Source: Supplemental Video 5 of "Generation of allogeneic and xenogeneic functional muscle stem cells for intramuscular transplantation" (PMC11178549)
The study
The authors correct the dystrophin mutation in Dmd-mdx mouse iPSCs carrying a Pax7-nGFP reporter (nuclear GFP in muscle stem cells), inject them into mouse or rat embryos to make chimeras, and test the iPSC-derived muscle stem cells and myoblasts in culture and after transplantation into dystrophic mice.

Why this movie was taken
It is part of the functional check of donor cells after a period in a host muscle. Myoblasts from a rat-mouse chimera were injected into tibialis anterior muscles of Dmd-mdx-4Cv; Prkdc-scid mice; 4 weeks later, Pax7-nGFP-positive cells were sorted out, expanded as myoblasts and put through in vitro differentiation into myotubes (multinucleated muscle cells). The movie shows this live culture in one greyscale panel that looks like transmitted light; no fluorescent marker or colour is shown. No scale bar or clock is visible in the frames supplied; frame interval and total duration are not stated.

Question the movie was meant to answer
How do myotubes made from these re-isolated cells behave in culture; is there any movement, and if so where, when and of what kind?

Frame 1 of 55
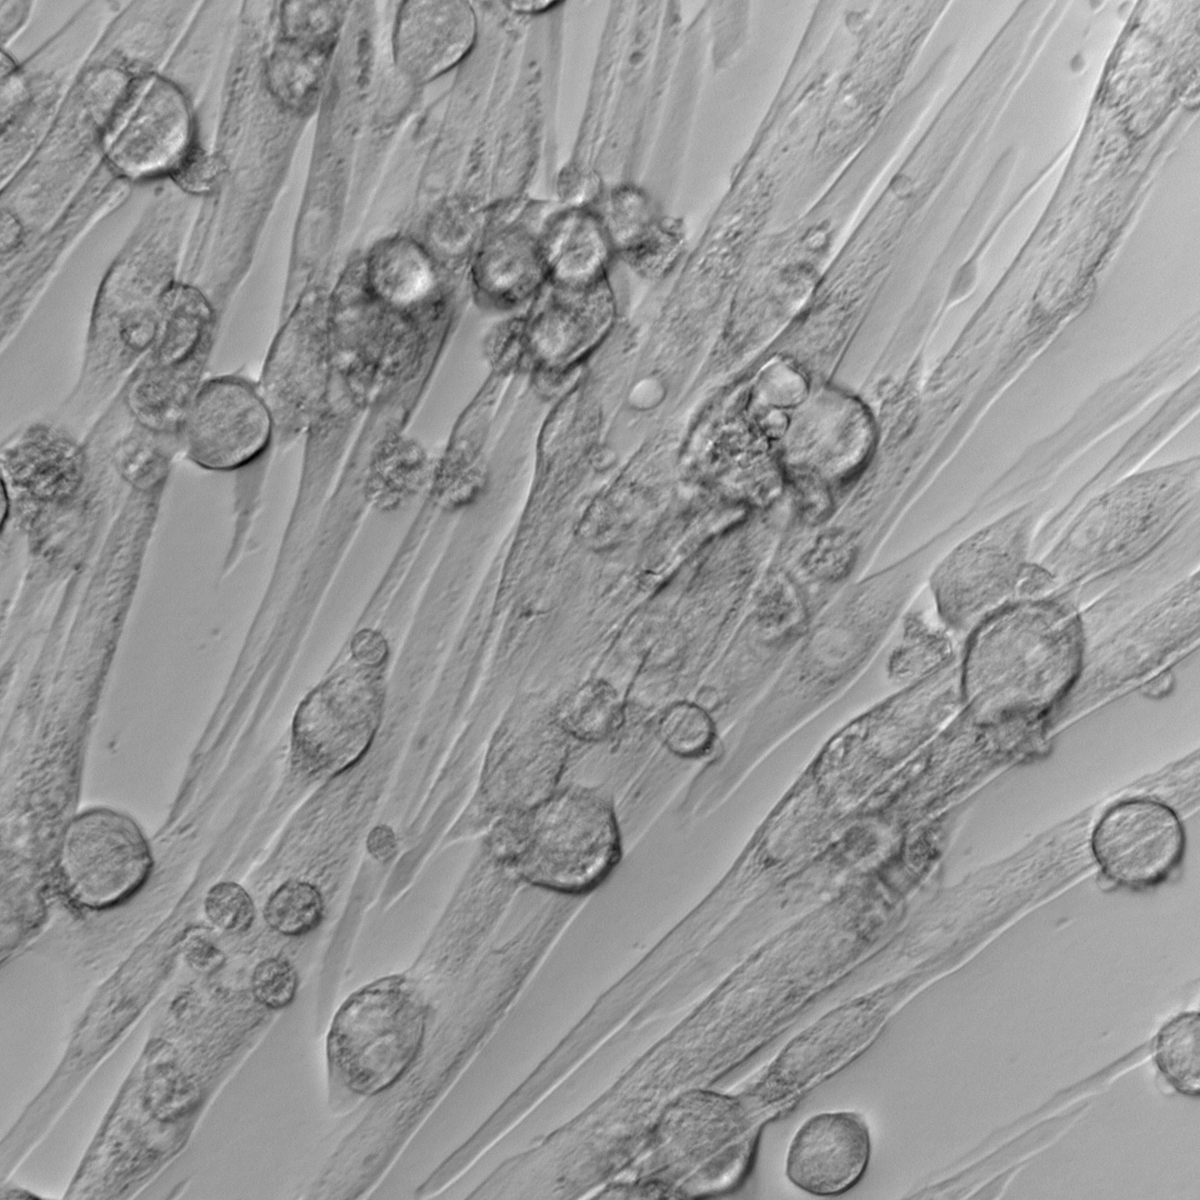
These are myotubes, syncytia built when Pax7-lineage myoblasts leave the cell cycle and fuse, so that many nuclei share one cytoplasm. In muscle cultures generally, myotubes then assemble actin and myosin into sarcomeres and develop the membranes and channels that couple excitation to calcium release. Mature enough ones can twitch without a nerve, each calcium pulse shortening the cell against its attachments. The movie therefore asks whether cells that spent four weeks in a dystrophic host muscle can still build a working contractile apparatus after sorting and expansion.

The culture is already well differentiated: long, broad, granular myotubes run roughly parallel and pack closely, with bare substrate between some of them. Thinner spindle-shaped cells lie among them and may be unfused myoblasts or slender myotubes. Smooth round bodies sit on or bulge from the tubes; they could be loosely attached cells, swollen blebs or retracted myotube ends. The coarse, granular clumps, especially in the central cluster, are probably dying cells and debris, common in differentiation cultures.

Elongated shape supports fusion, but nuclei are not clearly countable and I cannot make out convincing cross-striations. One still cannot show contraction; bodies attached to the tubes should serve as markers of any shortening.

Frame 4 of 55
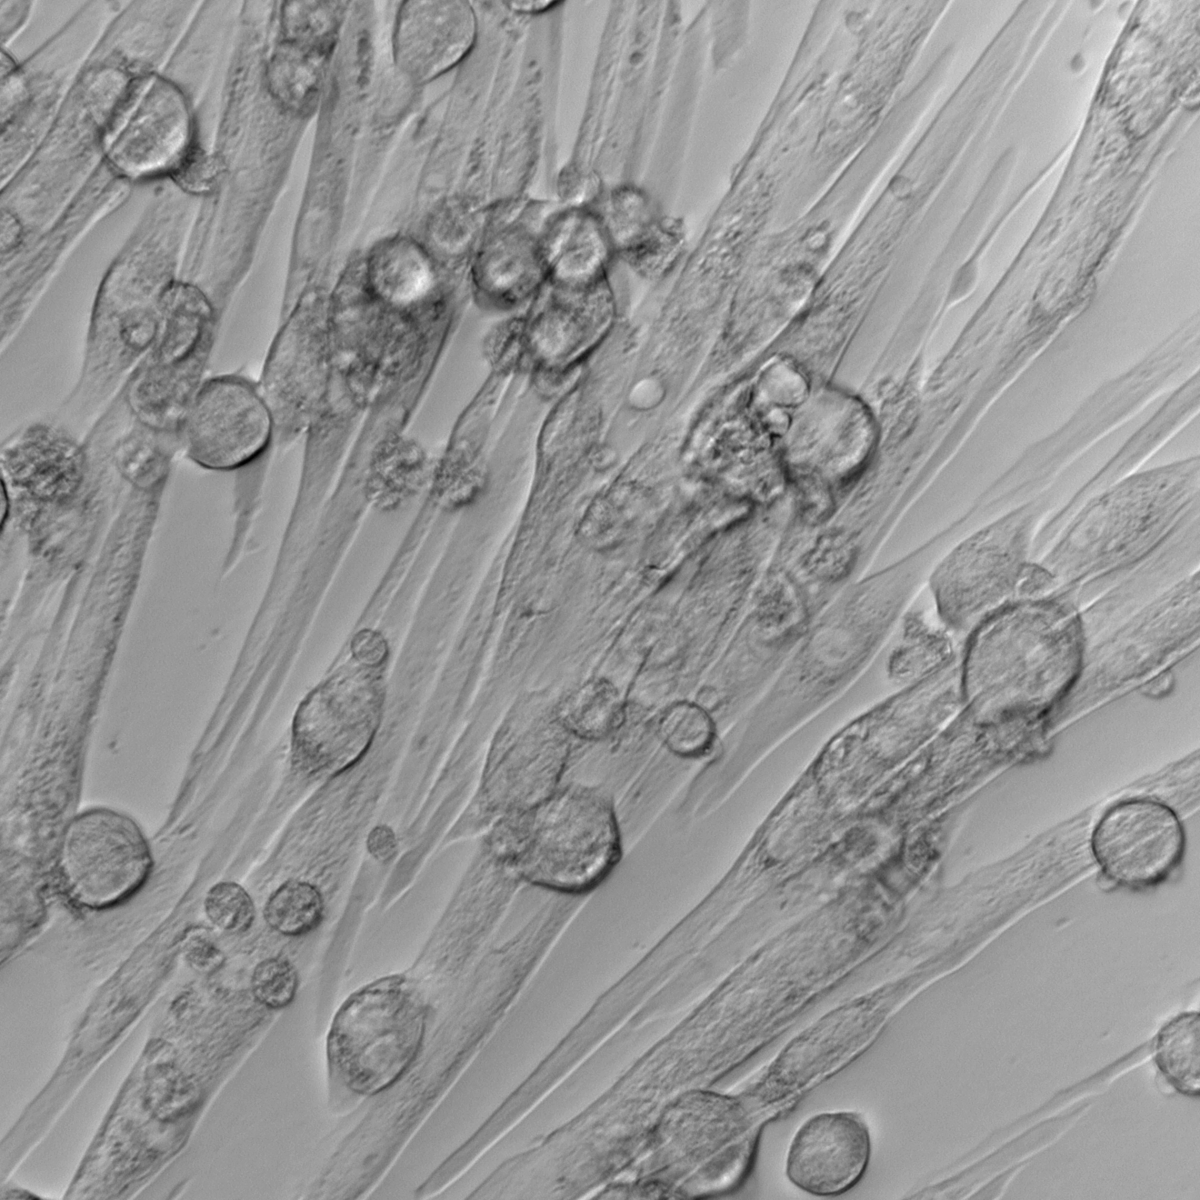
The myotubes are already contracting. The central, debris-laden myotube shortens at frame 2, is back in its frame 1 position at frame 3, and shortens again at frame 4. Each stroke carries the crumpled material and trailing strand along the tube toward the large round body by about 5% of that body's diameter. The tube stretch beyond the round body moves the opposite way, toward the crumpled material, so both sides draw together. That convergence is axial shortening, which debris rocking in the medium would not produce.

The broad neighbour twitches once, at frame 3: its granular patch is pulled away from the biggest round body and is mostly back one frame later. A third tube, beyond the round-cell cluster and with a smooth round body on its flank, recoils between frames 1 and 2. An angular cell in that cluster also jerks very slightly at frame 3.

Other tubes and most round bodies hold still, so stage drift is not the source. Full return between strokes is what calcium release followed by reuptake would give, though calcium is not visible here. The cells therefore have working, cycling contractile machinery.

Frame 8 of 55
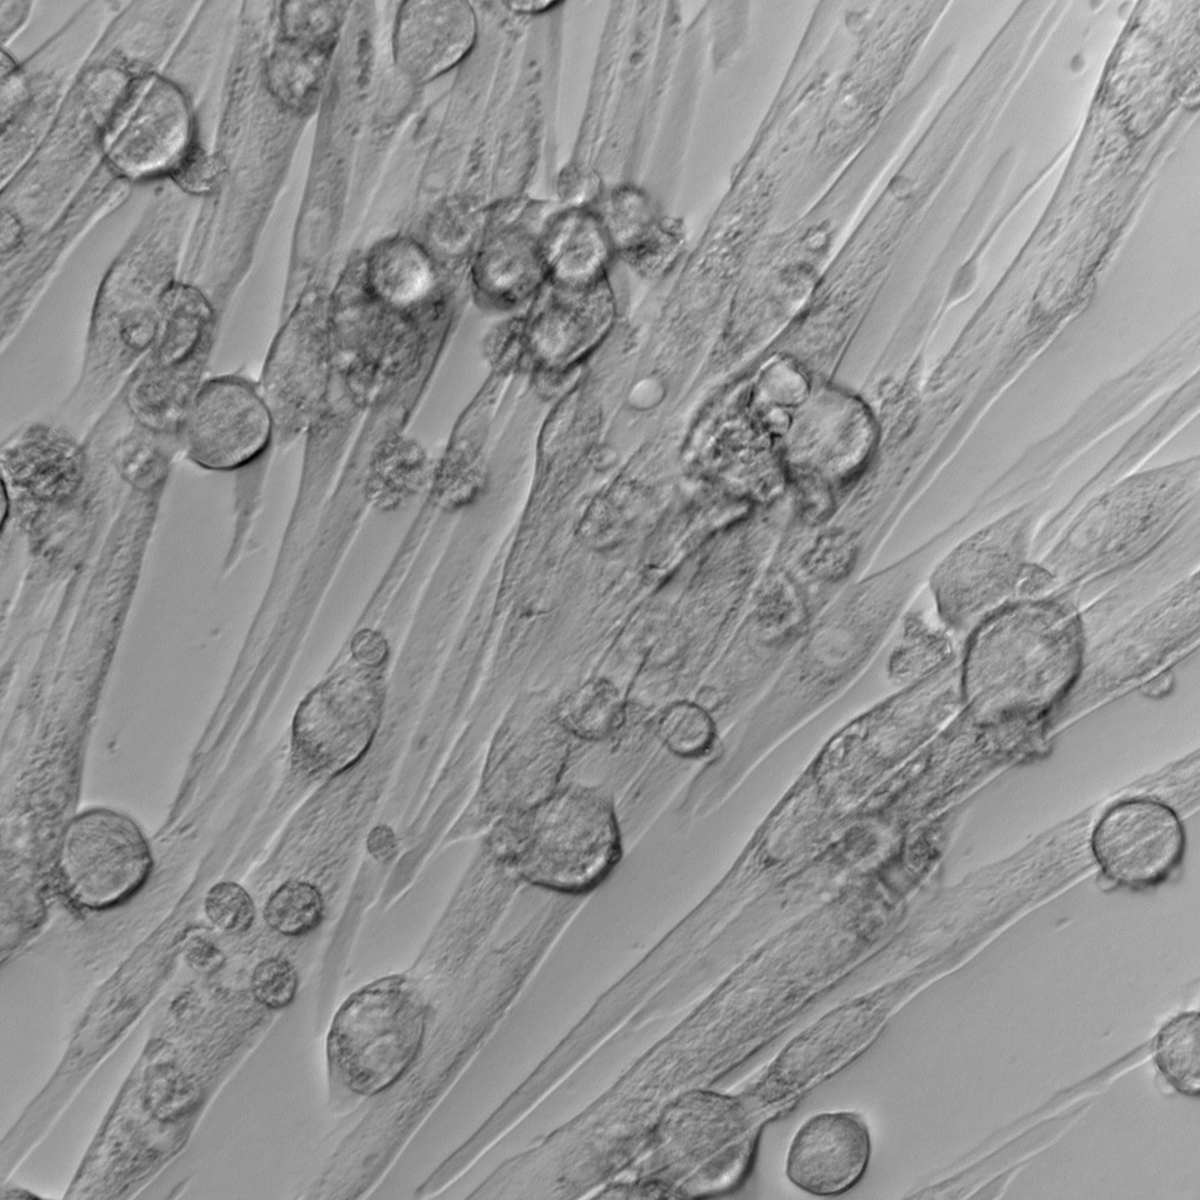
Three myotubes keep twitching, each with its own timing. The central, debris-laden tube is relaxed at frames 5 and 7 and shortened at frames 6 and 8, again drawing its crumpled material toward the large round body and letting it spring back. The broad neighbour stays relaxed except at frame 7, when its granular patch moves away from the biggest round body by about 6% of that body's diameter and then returns. The stretch of tube farther along moves toward the patch in the same frame, so this tube also shortens from both sides. The third tube, beyond the round-cell cluster, shortens at frames 6 and 8.

The broad tube fires exactly while the central one is relaxed, so a jolt to the dish or a field-wide pulse cannot explain both. Each syncytium probably depolarises and releases calcium on its own schedule. The biggest round body and the outer tube edges hardly move, so adhesions and less active neighbouring segments probably take up most of the strain. With strokes as short as the sampling step, the true rate is uncertain.

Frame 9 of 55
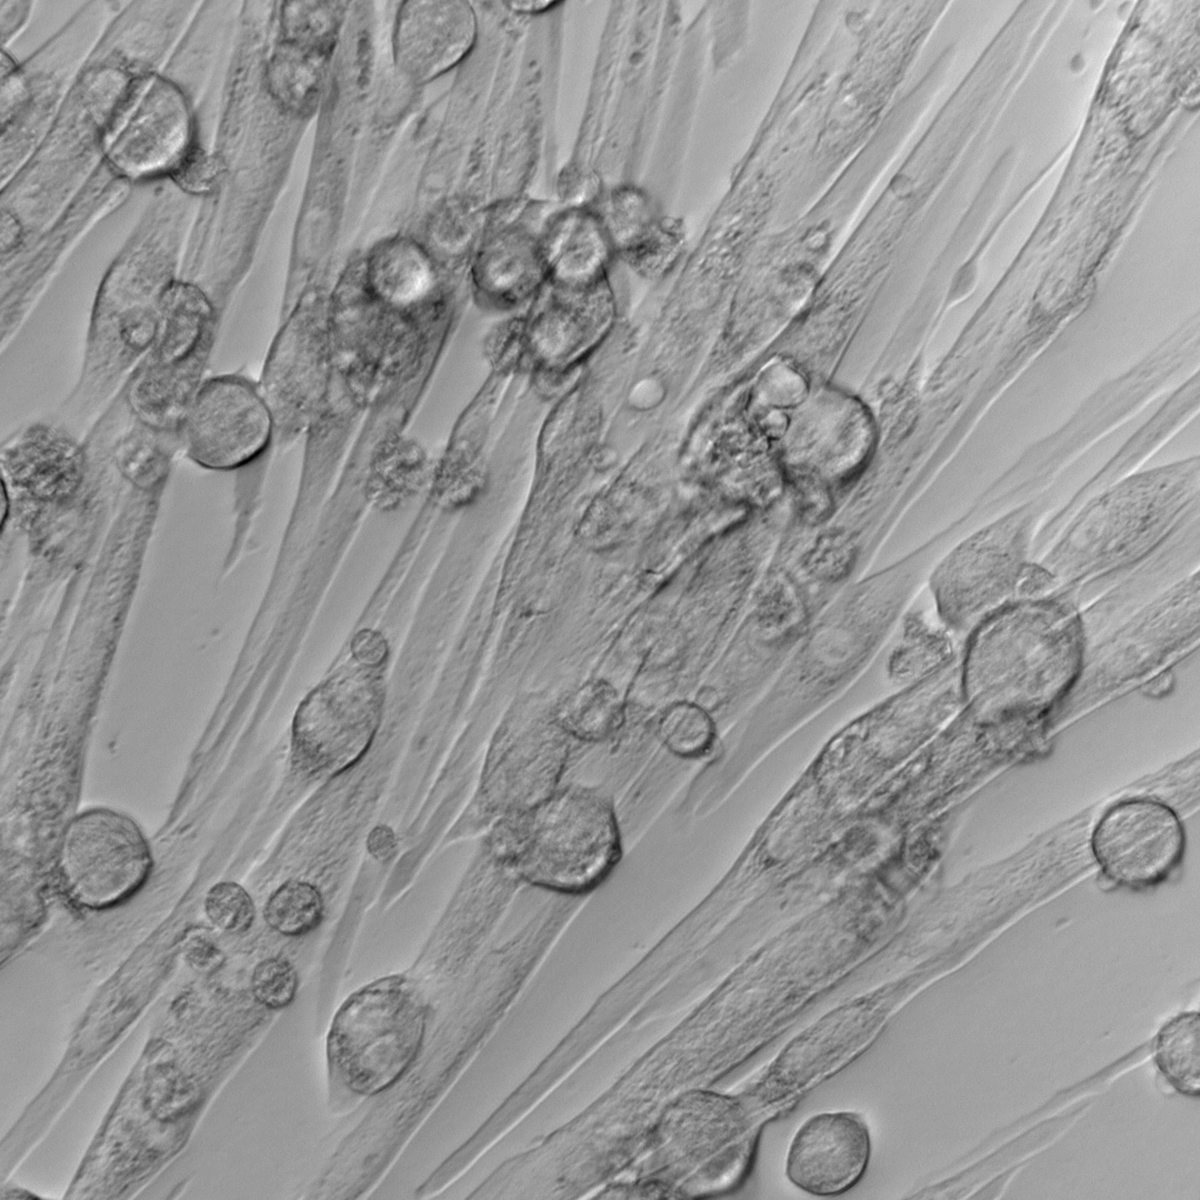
The central, debris-laden myotube relaxes over this step. The crumpled material and trailing strand, pulled toward the large round body at frame 8, travel back along the tube to their earlier resting position, and the tube stretch beyond the round body slides back the other way. The change is therefore the recoil of a stroke rather than the start of one.

Springing back within one frame fits elastic adhesions and cytoskeleton re-extending the tube once crossbridges let go, probably as calcium is pumped back into the sarcoplasmic reticulum. The third tube, beyond the round-cell cluster, relaxes in the same step. The broad neighbour is already relaxed and moves little. Still surroundings exclude stage drift.

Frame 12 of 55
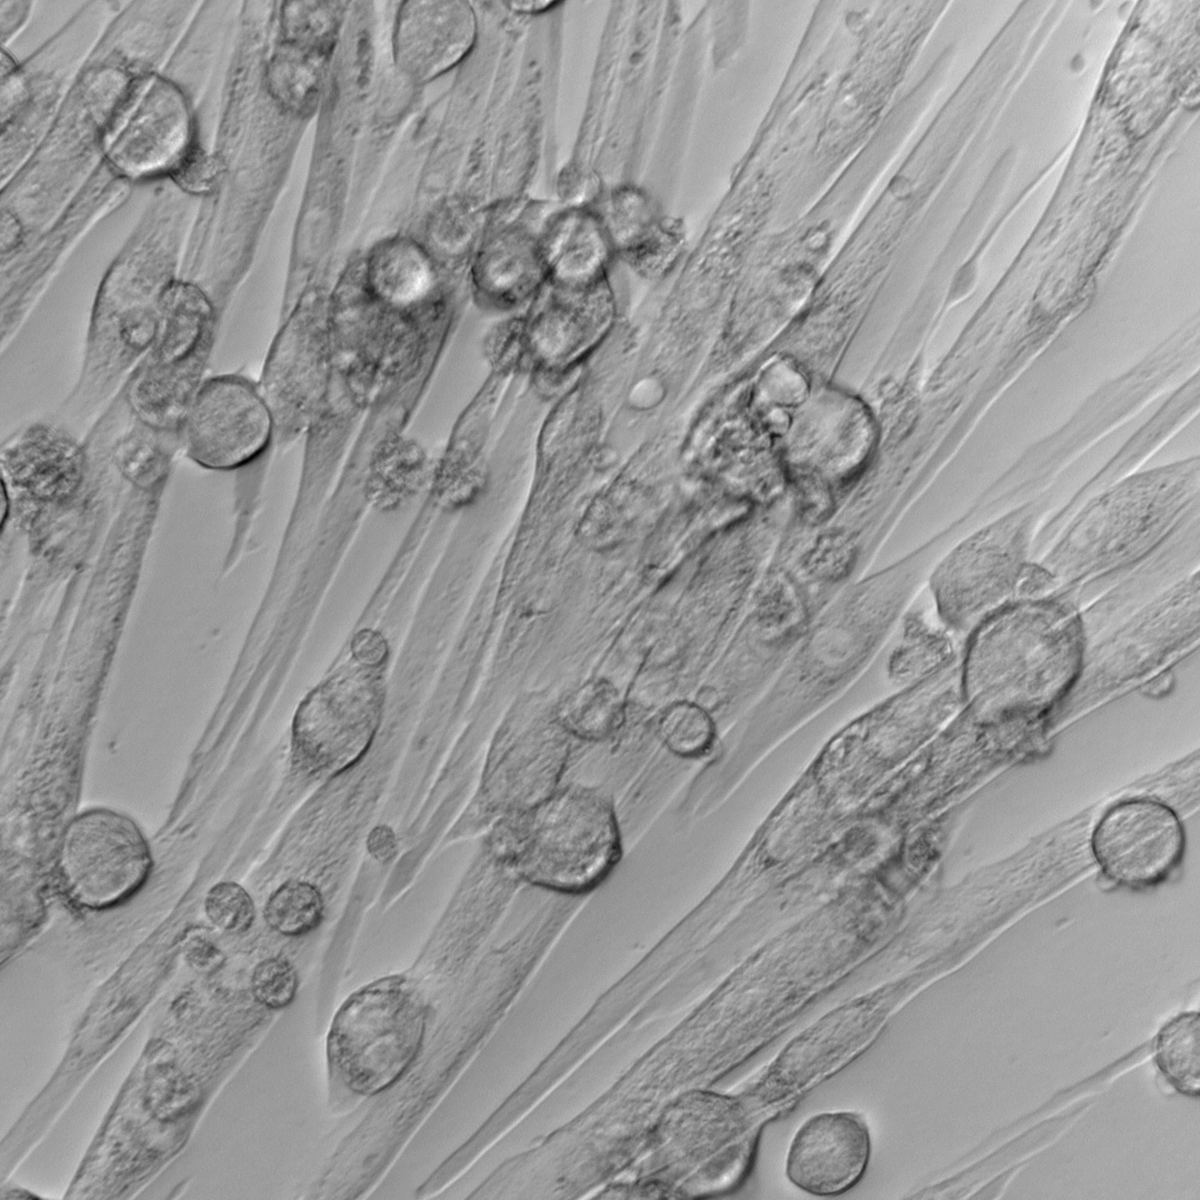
The central, debris-laden myotube goes through two more full strokes. It is shortened at frames 10 and 12 and fully relaxed at frame 11, with the crumpled material, trailing strand and, by a smaller amount, the large round body moving together along the tube and back. Shortening on every other frame with a complete return makes this repetitive twitching, neither held tension nor creep.

The broad neighbour twitches at frame 11, while the central tube is relaxed, pulling its granular patch away from the biggest round body and letting it return by frame 12. Its strokes have so far come about four frames apart. The third tube, beyond the round-cell cluster, shows only an intermediate shortening at frames 10 and 11, as if the exposures fell on either side of a peak. The angular cell in the round-cell cluster jerks again at frame 11, its first movement since frame 3.

The tubes thus beat at different rates side by side, which points to separate pacing in each syncytium, with no sign of spread between them.

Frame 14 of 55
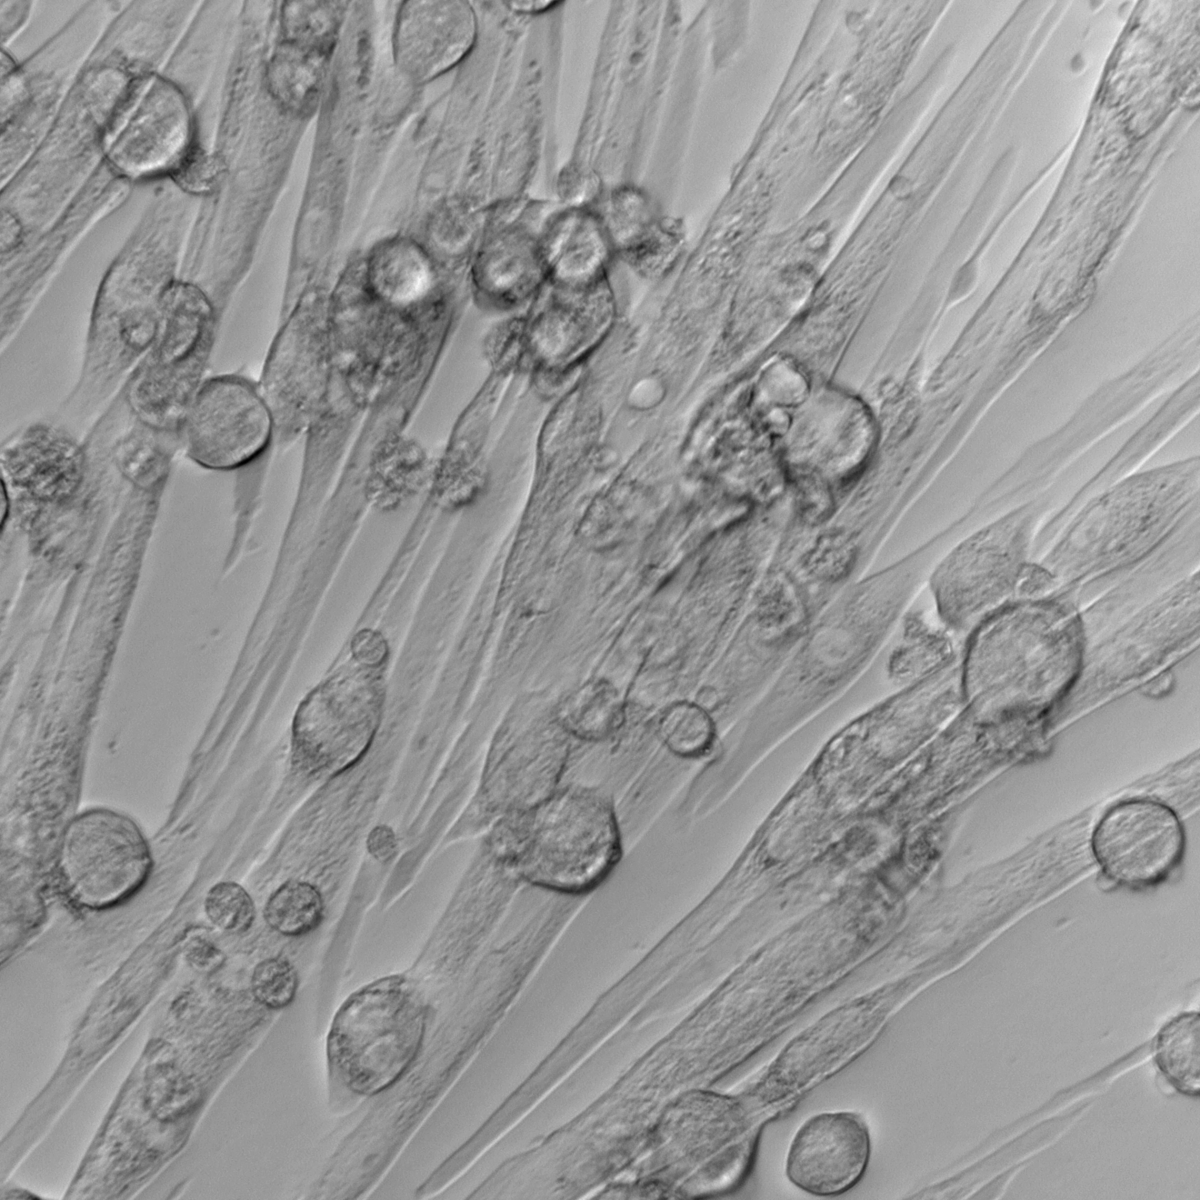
The central, debris-laden myotube continues to beat, relaxed at frame 13 and shortened at frame 14. The crumpled material and strand again slide toward the large round body, but now look blurred as well as displaced, and the strand's kinked end is lost. The neighbouring cells stay sharp, so this is probably movement during the exposure, with the frame catching the tube in mid-stroke.

The third tube, beyond the round-cell cluster, shortens at frame 13 and relaxes at frame 14, opposite to the central tube in this pair. The broad neighbour stays relaxed in both frames, consistent with its slower rhythm. The alternation rules out settling of loose material, which would move once and stop.

